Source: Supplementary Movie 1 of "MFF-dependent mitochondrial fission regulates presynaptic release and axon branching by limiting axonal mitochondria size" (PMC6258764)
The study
The authors work on mouse cortical pyramidal neurons, in culture and in the brain, and reduce Mitochondrial fission factor (MFF, an outer-membrane receptor for the fission protein Drp1) with shRNA to test its role in axonal mitochondria and axon development.

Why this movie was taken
It is part of the experiments on mitochondria passing from the cell body into the axon. Cultured neurons, electroporated at E15.5 and filmed at 10 days in vitro, carry control shRNA or Mff shRNA, and mEos2, a photoconvertible protein targeted to the mitochondrial matrix. Mitochondria in the cell body were photoconverted before time-lapse imaging. Green is unconverted mEos2 and magenta is converted mEos2; the second view shows converted mEos2 alone in grey. In the frame seen, the merge is above and the grey view below, and a yellow arrow labels the axon. The file opens with a title card; control and knockdown are probably shown one after the other, but this and their order are unsure. Printed clock in minutes, reaching 59.50 min. Scale bar 10 µm.

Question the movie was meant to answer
How often do mitochondria enter the axon from the cell body, how long are they when they enter, and does either depend on MFF?

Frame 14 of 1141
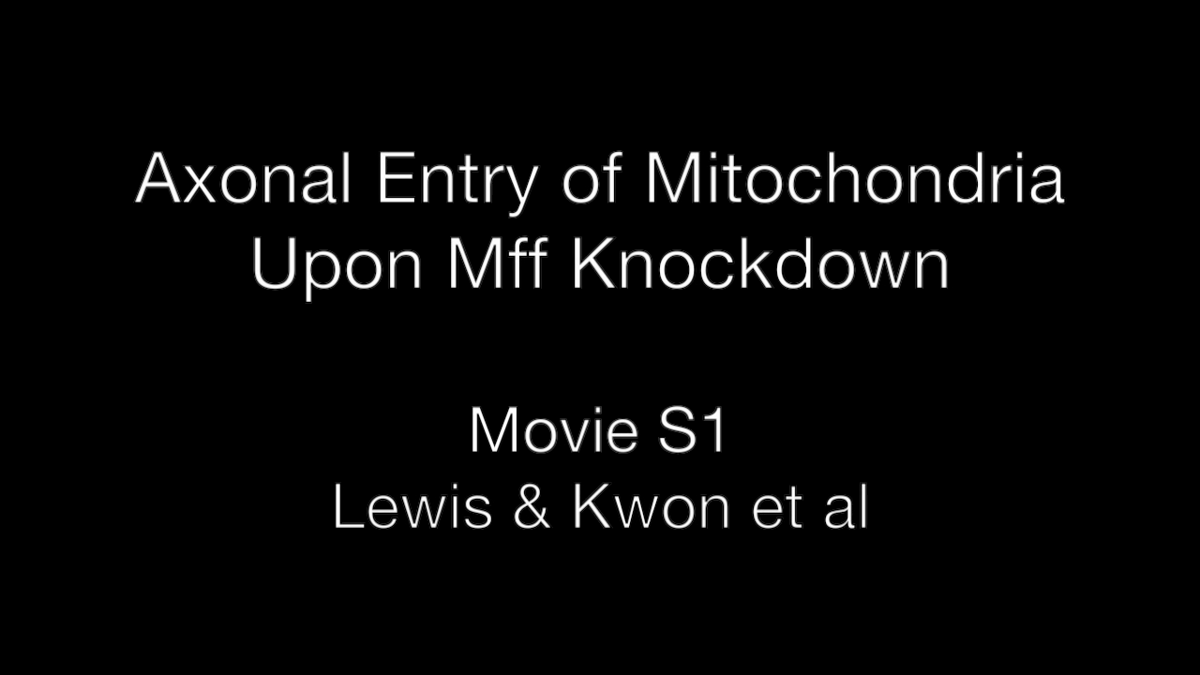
Cortical pyramidal neurons keep two very different mitochondrial populations: in many studies, dendrites hold long, often overlapping tubules, whereas axons hold short, well-separated mitochondria, commonly about a micrometre long. Kinesin motors carry mitochondria from the cell body along axonal microtubules, dynein brings them back, and many eventually park, often near presynaptic sites, where they supply ATP and take up calcium. Their length reflects the balance between fusion by mitofusins and OPA1 and fission by Drp1, a cytosolic GTPase that constricts mitochondria after receptors such as MFF recruit it to the outer membrane.

The experiment asks whether MFF-dependent fission sets the size of mitochondria as they leave the cell body, and whether losing it alters how often they enter. Matrix-targeted mEos2 makes this readable: photoconversion in the soma marks the resident mitochondria, so a converted organelle that later appears in the axon should have come from the cell body. Fusion can complicate this, because it mixes converted and unconverted matrix protein. Longer entering mitochondria after knockdown would support a role for MFF; unchanged entry frequency would suggest that transport does not require it.

No neuron is visible yet; the title card names only axonal entry upon Mff knockdown, so the cells' starting state remains unknown.

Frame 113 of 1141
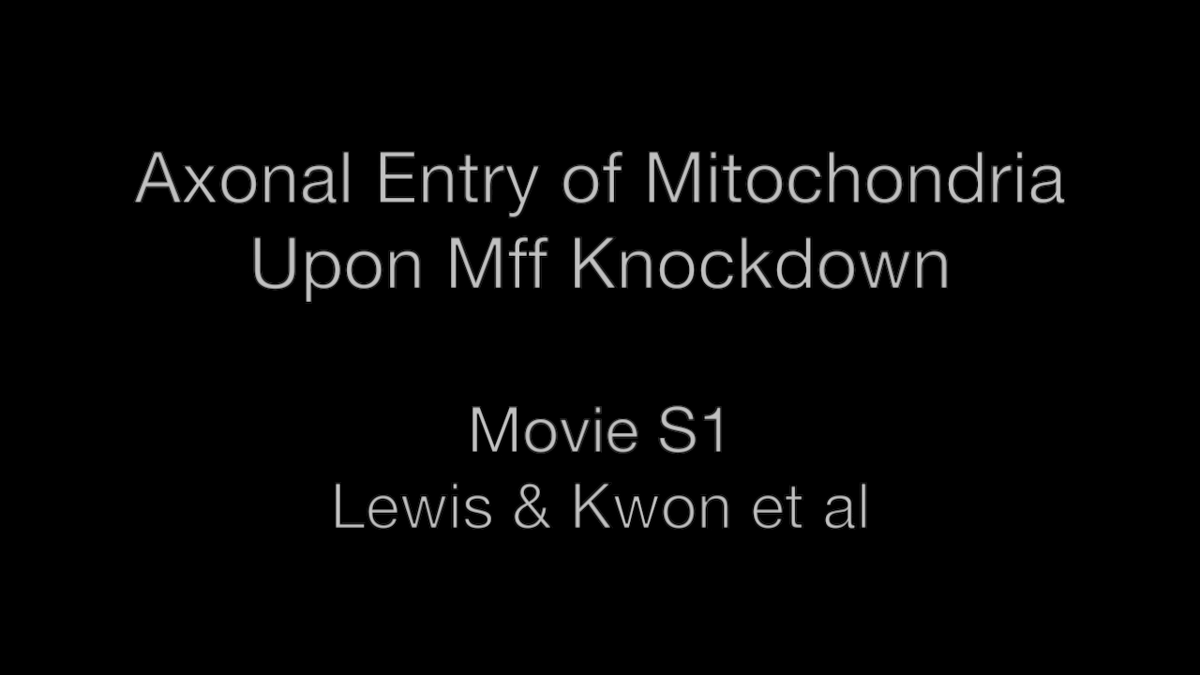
No neuron has appeared yet: the title card is only fading out, so this interval says nothing about mitochondrial entry, mitochondrial length or the effect of losing MFF, and the biological clock has not started.

When the cells appear, the first thing to judge is how well photoconversion was confined to the cell body. Converted mEos2 already lying in the axon at the start could not be counted as entry. The second is where any length difference arises. If MFF acts before or during entry, mitochondria in knockdown neurons should already be long as they cross the axon's base; if it acts only further along, they should enter at normal length and stay long, or lengthen by fusion, once inside. One neuron per condition can illustrate such a difference, but entry frequency needs counts from many axons.

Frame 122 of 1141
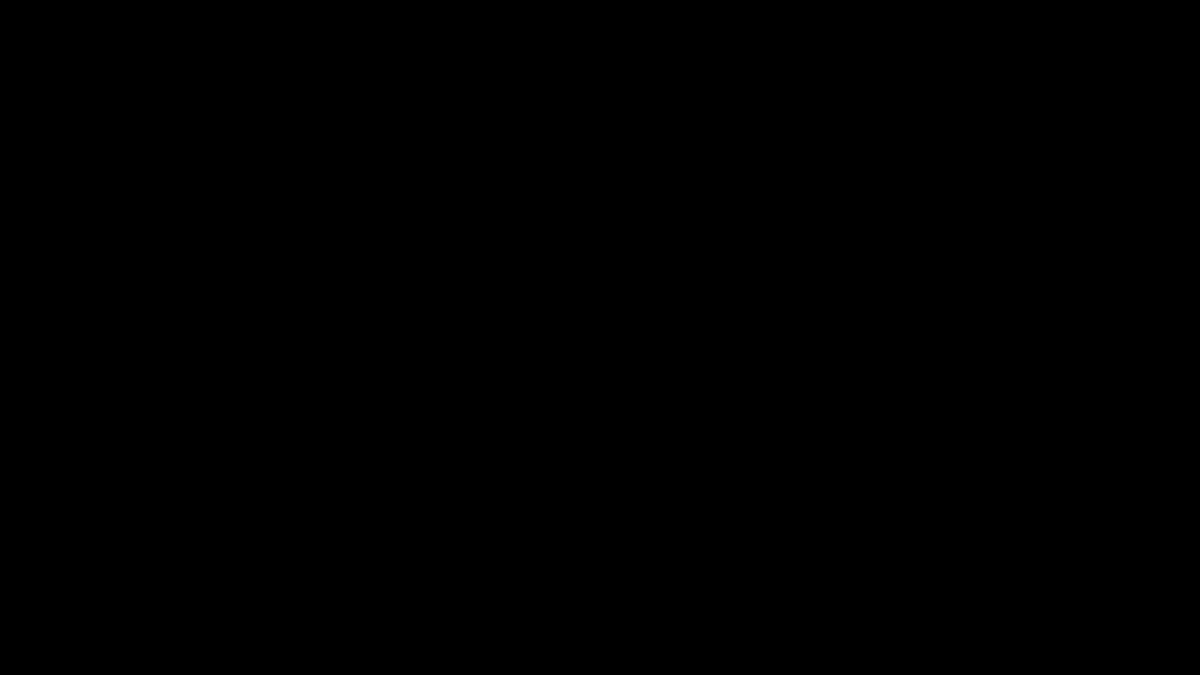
No neuron or mitochondrion is visible yet: the title has faded to black, and brightening reveals no mEos2 signal. The blank is an edit between sections, not darkness in the cells, so it says nothing about mitochondrial entry or the effect of losing MFF.

Once the axon appears, movement and length will need separate readings. Kinesin and dynein carry mitochondria along the same microtubules in opposite directions, so a converted mitochondrion near the axon's base counts as an entry only if it can be followed outward from the cell body; one that moves in and turns back should not count as net delivery. Length is best judged while a mitochondrion is clearly separate from its neighbours, because two travelling close together can look like one long organelle, which would mimic the elongation expected if MFF-dependent fission were reduced.

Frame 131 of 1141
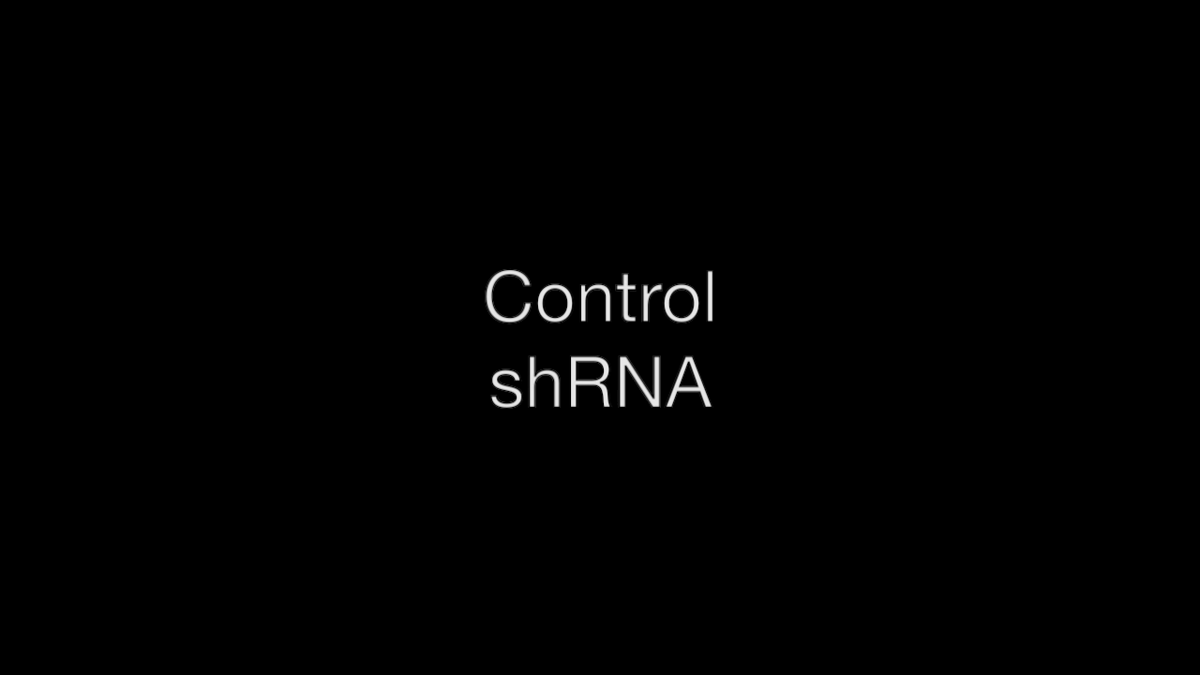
The neurons in the coming section should have MFF at its normal level, because the card now reads "Control shRNA"; this settles the order, with the control first. No cell or mEos2 signal is visible yet, so nothing can be said about mitochondrial entry or length.

Control neurons still go through electroporation, process a hairpin through the RNA interference machinery and carry photoconverted mEos2. They therefore account for the general burden of these steps, including any slowing of transport by light damage, and leave loss of MFF as the intended difference. With MFF available to recruit Drp1, the prediction is that converted mitochondria will leave the cell body as short, separate units. If long ones enter this axon too, elongation in the knockdown would be harder to attribute to MFF. The control also gives the baseline entry rate, although one axon over a single recording may show only a few events.

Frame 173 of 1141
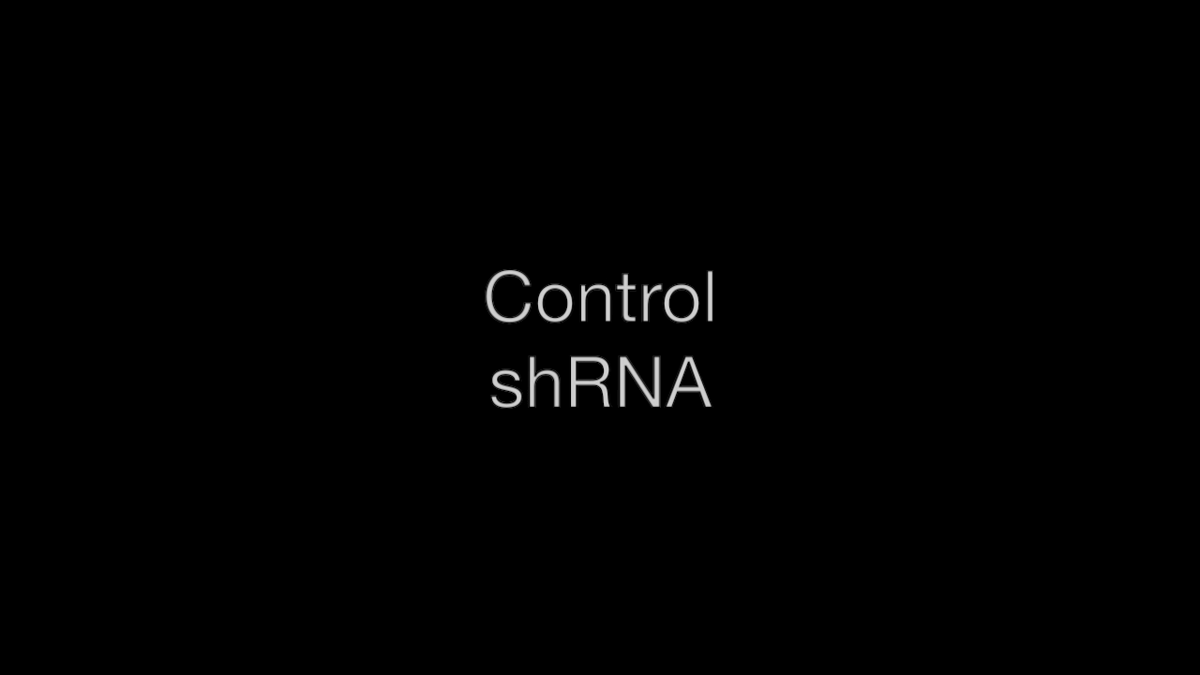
The control neuron has still not appeared: its "Control shRNA" card is only brightening and then starting to fade, so no mitochondrion can be followed yet and both the baseline entry rate and the baseline length remain open.

When the neuron does appear, the stretch to watch is the axon's base. In other work on neurons, the axon initial segment, with its ankyrin-G and dense actin scaffold, helps sort which cargo passes from the cell body into the axon, and mitochondria must cross it on microtubules. Converted mitochondria that pause there, reverse or divide would suggest that delivery is regulated at this point, whereas smooth passage of already short ones would suggest that their size was set earlier, in the cell body. Either pattern is only a prediction for now.

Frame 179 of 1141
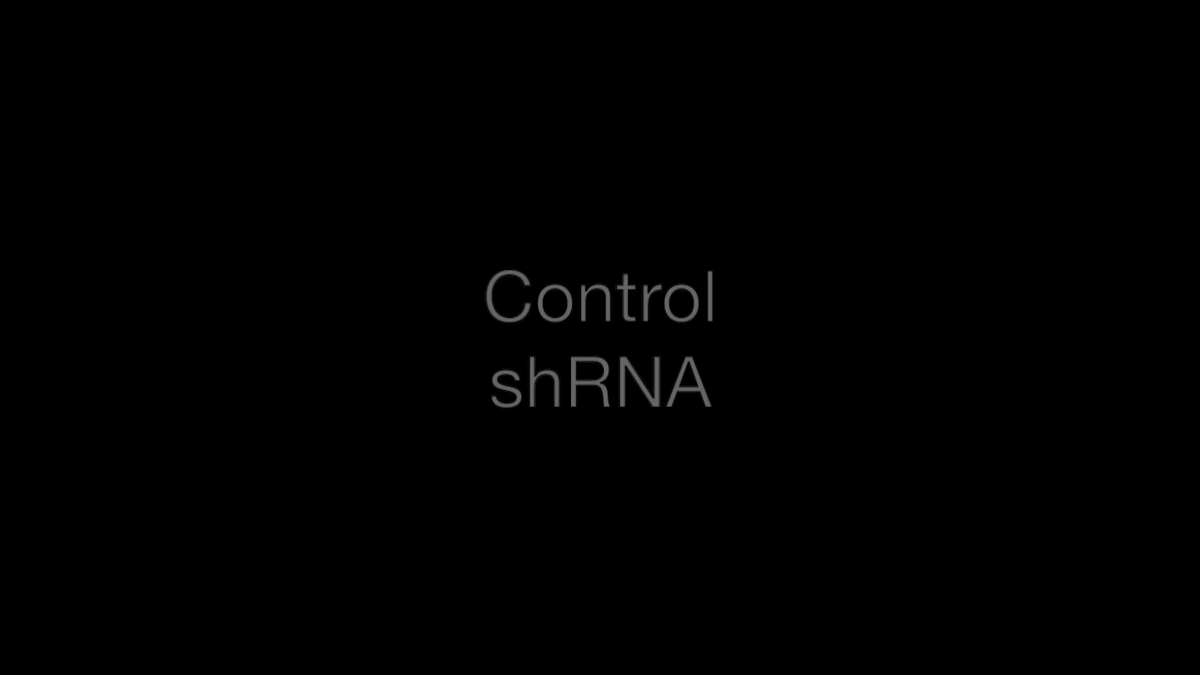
The control neuron is still out of view: only its "Control shRNA" card is fading, with no mEos2 signal around it, so mitochondrial entry and length at normal MFF levels remain unobserved.

One further point will matter once the neuron appears. Photoconversion of mEos2 is irreversible, because light cuts the protein backbone at the chromophore, so a mitochondrion that leaves the cell body should keep its converted label throughout filming, apart from bleaching or dilution by fusion. A converted mitochondrion that vanishes from the axon's base would therefore more likely have moved away or out of focus than lost its label. In other work, moving axonal mitochondria often cover some tenths of a micrometre per second, so a fast one could cross the base between two widely spaced time points, and the visible entries may be an undercount.

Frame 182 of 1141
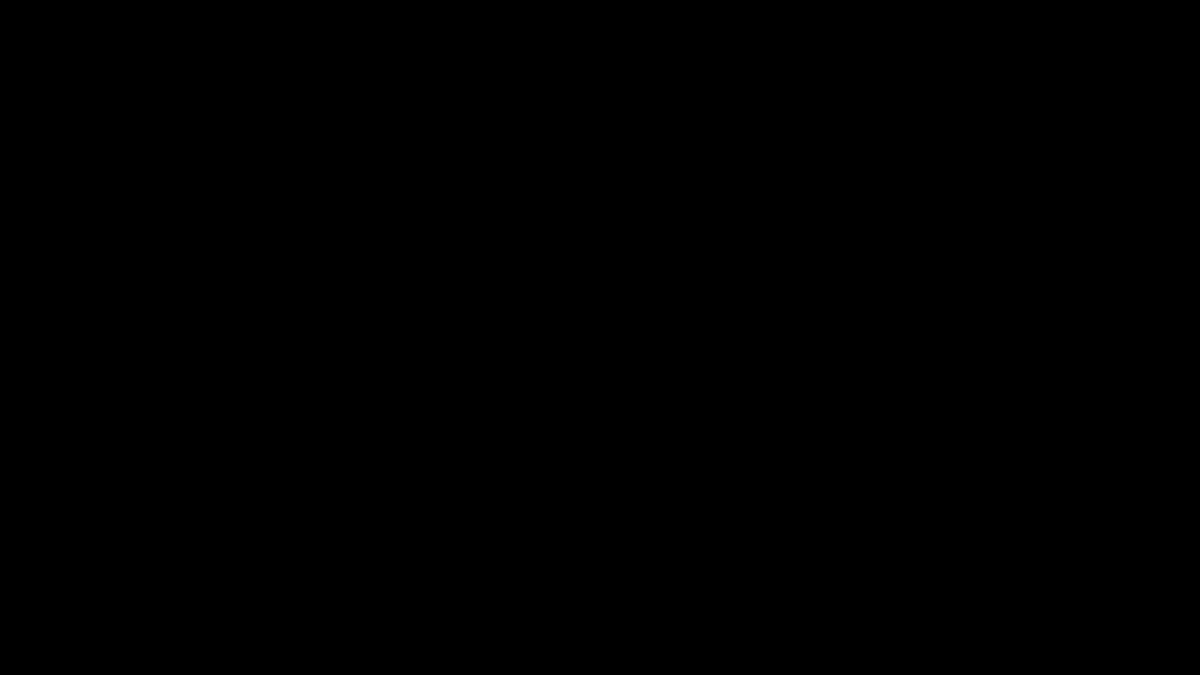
The control neuron is still not in view: its card has gone and the screen is blank between sections, so the absence of mEos2 signal says nothing about its mitochondria, and entry and length at normal MFF levels remain unobserved.

When the neuron appears, the unconverted mEos2 will be as informative as the converted form. Mitochondria already living in the axon should carry only unconverted protein, so they show the length the axon maintains, and newcomers from the cell body can be compared with them directly. If newcomers match residents, size was probably set before or during entry; if they are longer, further fission inside the axon would be the likelier explanation. A mitochondrion carrying both forms would be ambiguous, because incomplete conversion in the cell body or fusion with a resident could each produce it.

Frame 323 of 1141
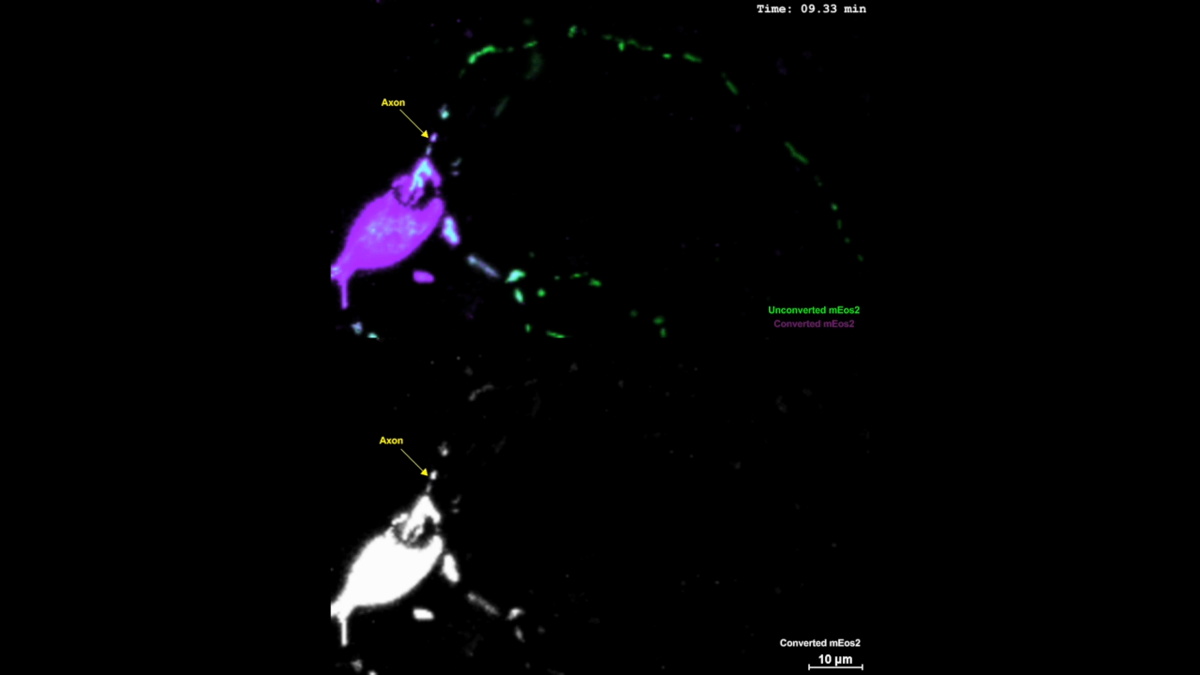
The control neuron now sends a short mitochondrion from its cell body into the axon. By 7.83 min, a strongly converted organelle joins the cell-body signal at the axon's base; by 9.33 min, a compact one about 1-2 µm long lies separate, roughly 2 µm farther out. Its predominantly converted mEos2 supports somatic origin. A fainter, mixed-label mitochondrion just outside the base also moves out, reaching the parked one by about 8 min, but it was already in the axon at the start and cannot count as an entry.

Transport farther along is much faster: a small converted mitochondrion, first seen leaving the parked one, travels about 100 µm outward between roughly 0.5 and 5.5 min, about 0.3 µm/s with pauses and nearly 0.8 µm/s at the end. The newcomer's slow advance therefore probably reflects interrupted kinesin movement.

Mainly unconverted residents along this axon are separate and mostly short, some a few micrometres long, so the newcomer falls within their size range. Fission itself is unseen, because the saturated cell-body signal hides individual mitochondria; MFF-Drp1 could have cut the newcomer, or it was already short.

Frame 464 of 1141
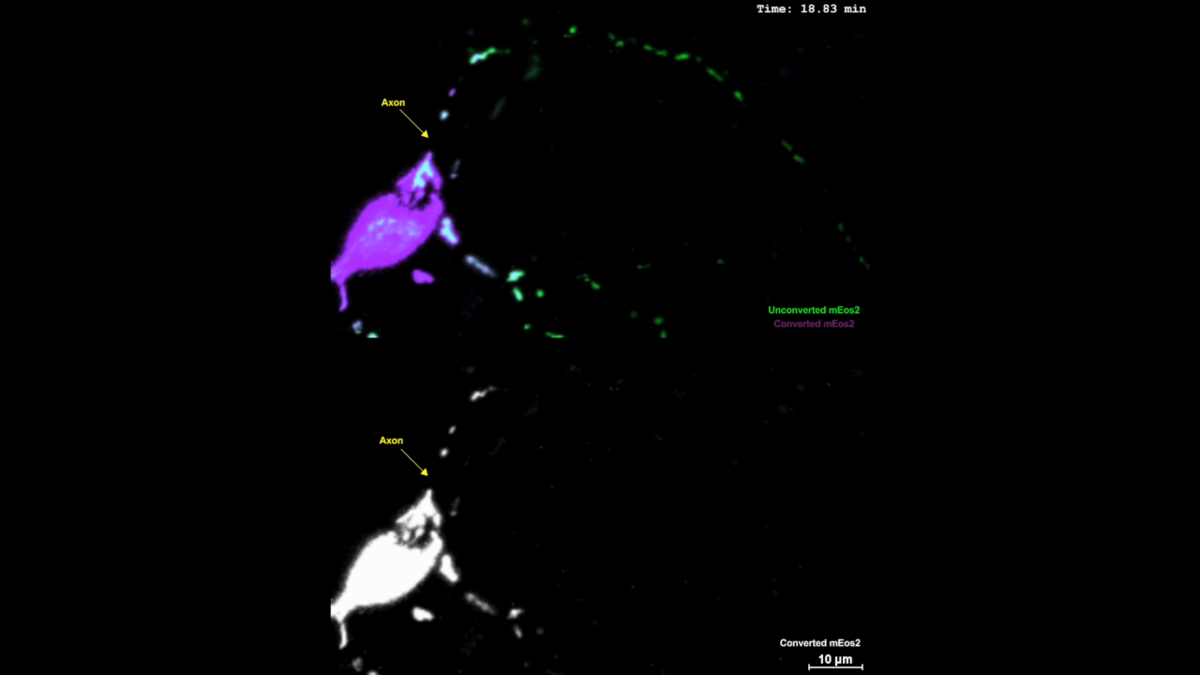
The control neuron has now delivered its mitochondrion into the axon: the strongly converted newcomer reaches the parked, mixed-label mitochondrion by 11.00 min, lies beyond it by 12.50 min and is clearly separate by 15.67 min. The parked one barely moves, so motors are engaged selectively on neighbours. Net progress is roughly 9 µm in 9.5 min, implying long pauses. A smaller converted unit, about 1 µm long, appears just outside the cell body at 15.17 min, advances about 2 µm in 10 s and merges with the parked signal, so it is probably a second entry.

The newcomer stretches to about 2-3 µm, narrows in its middle and by about 17.5 min separates into two compact units. The leading one runs on to the longer resident by about 18 min while the other stays behind. Fission inside the axon would explain this, although two organelles travelling end to end would look alike.

The resident gains converted mEos2 in two steps: modestly by 14 min, after the mixed-label mitochondrion ahead of the newcomer reaches it, and strongly when the newcomer's leading part arrives. Fusion would mix their matrices, but close overlap could look the same.

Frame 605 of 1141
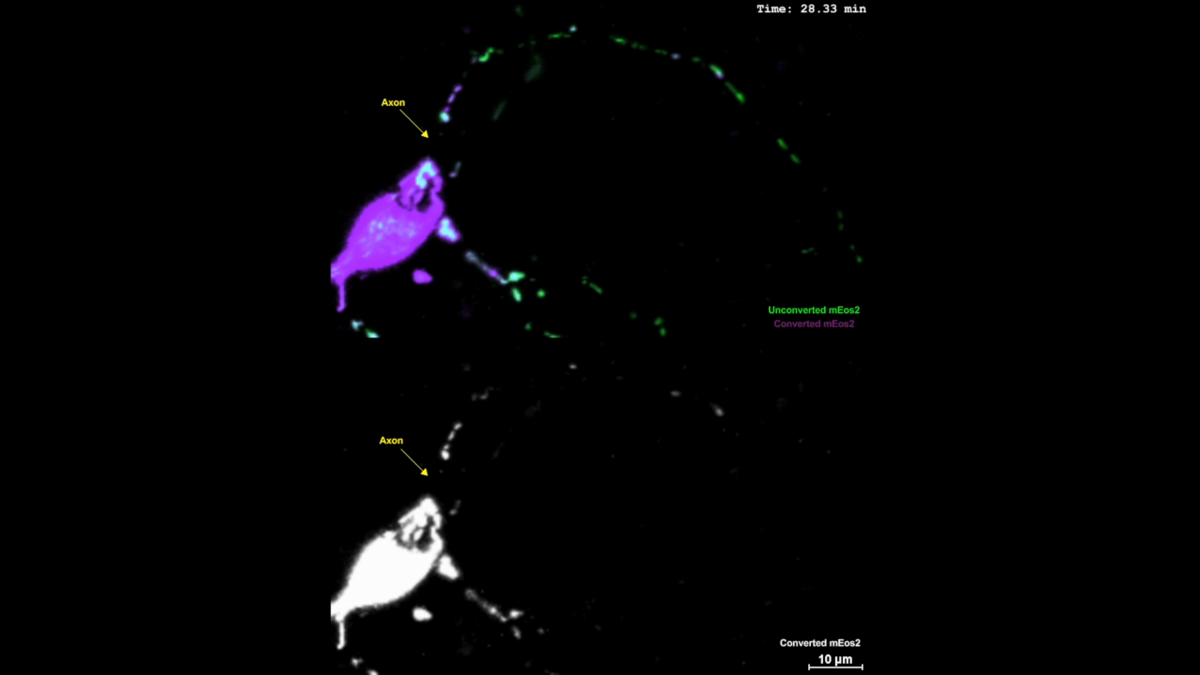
The control neuron sends another short mitochondrion into its axon. A nub of converted mEos2 at the axon's base is separate by 23.50 min, about 1-2 µm long, reaches the parked mitochondrion by 26.67 min and has passed it by 28.33 min. Two smaller converted units, about 1 µm each, leave more quickly: one at 21.67 min, which passes the parked mitochondrion and reaches the long resident by about 24 min, and one at 28.17 min. Short size at entry is therefore repeated, supporting size being set before or during entry, though release from the saturated cell body by fission is not seen.

Meanwhile the long resident comes apart between about 19 and 21 min. A largely unconverted piece moves back toward the cell body and joins the parked mitochondrion by about 22 min, and another moves outward some 25 µm; fission or the separation of touching neighbours could explain this. The newcomer's leading part also leaves the resident, still compact and converted, which favours overlap or brief contact over complete mixing. It docks about 17 µm farther for some 2.5 min, then lies roughly 45 µm past the resident by 28.33 min.

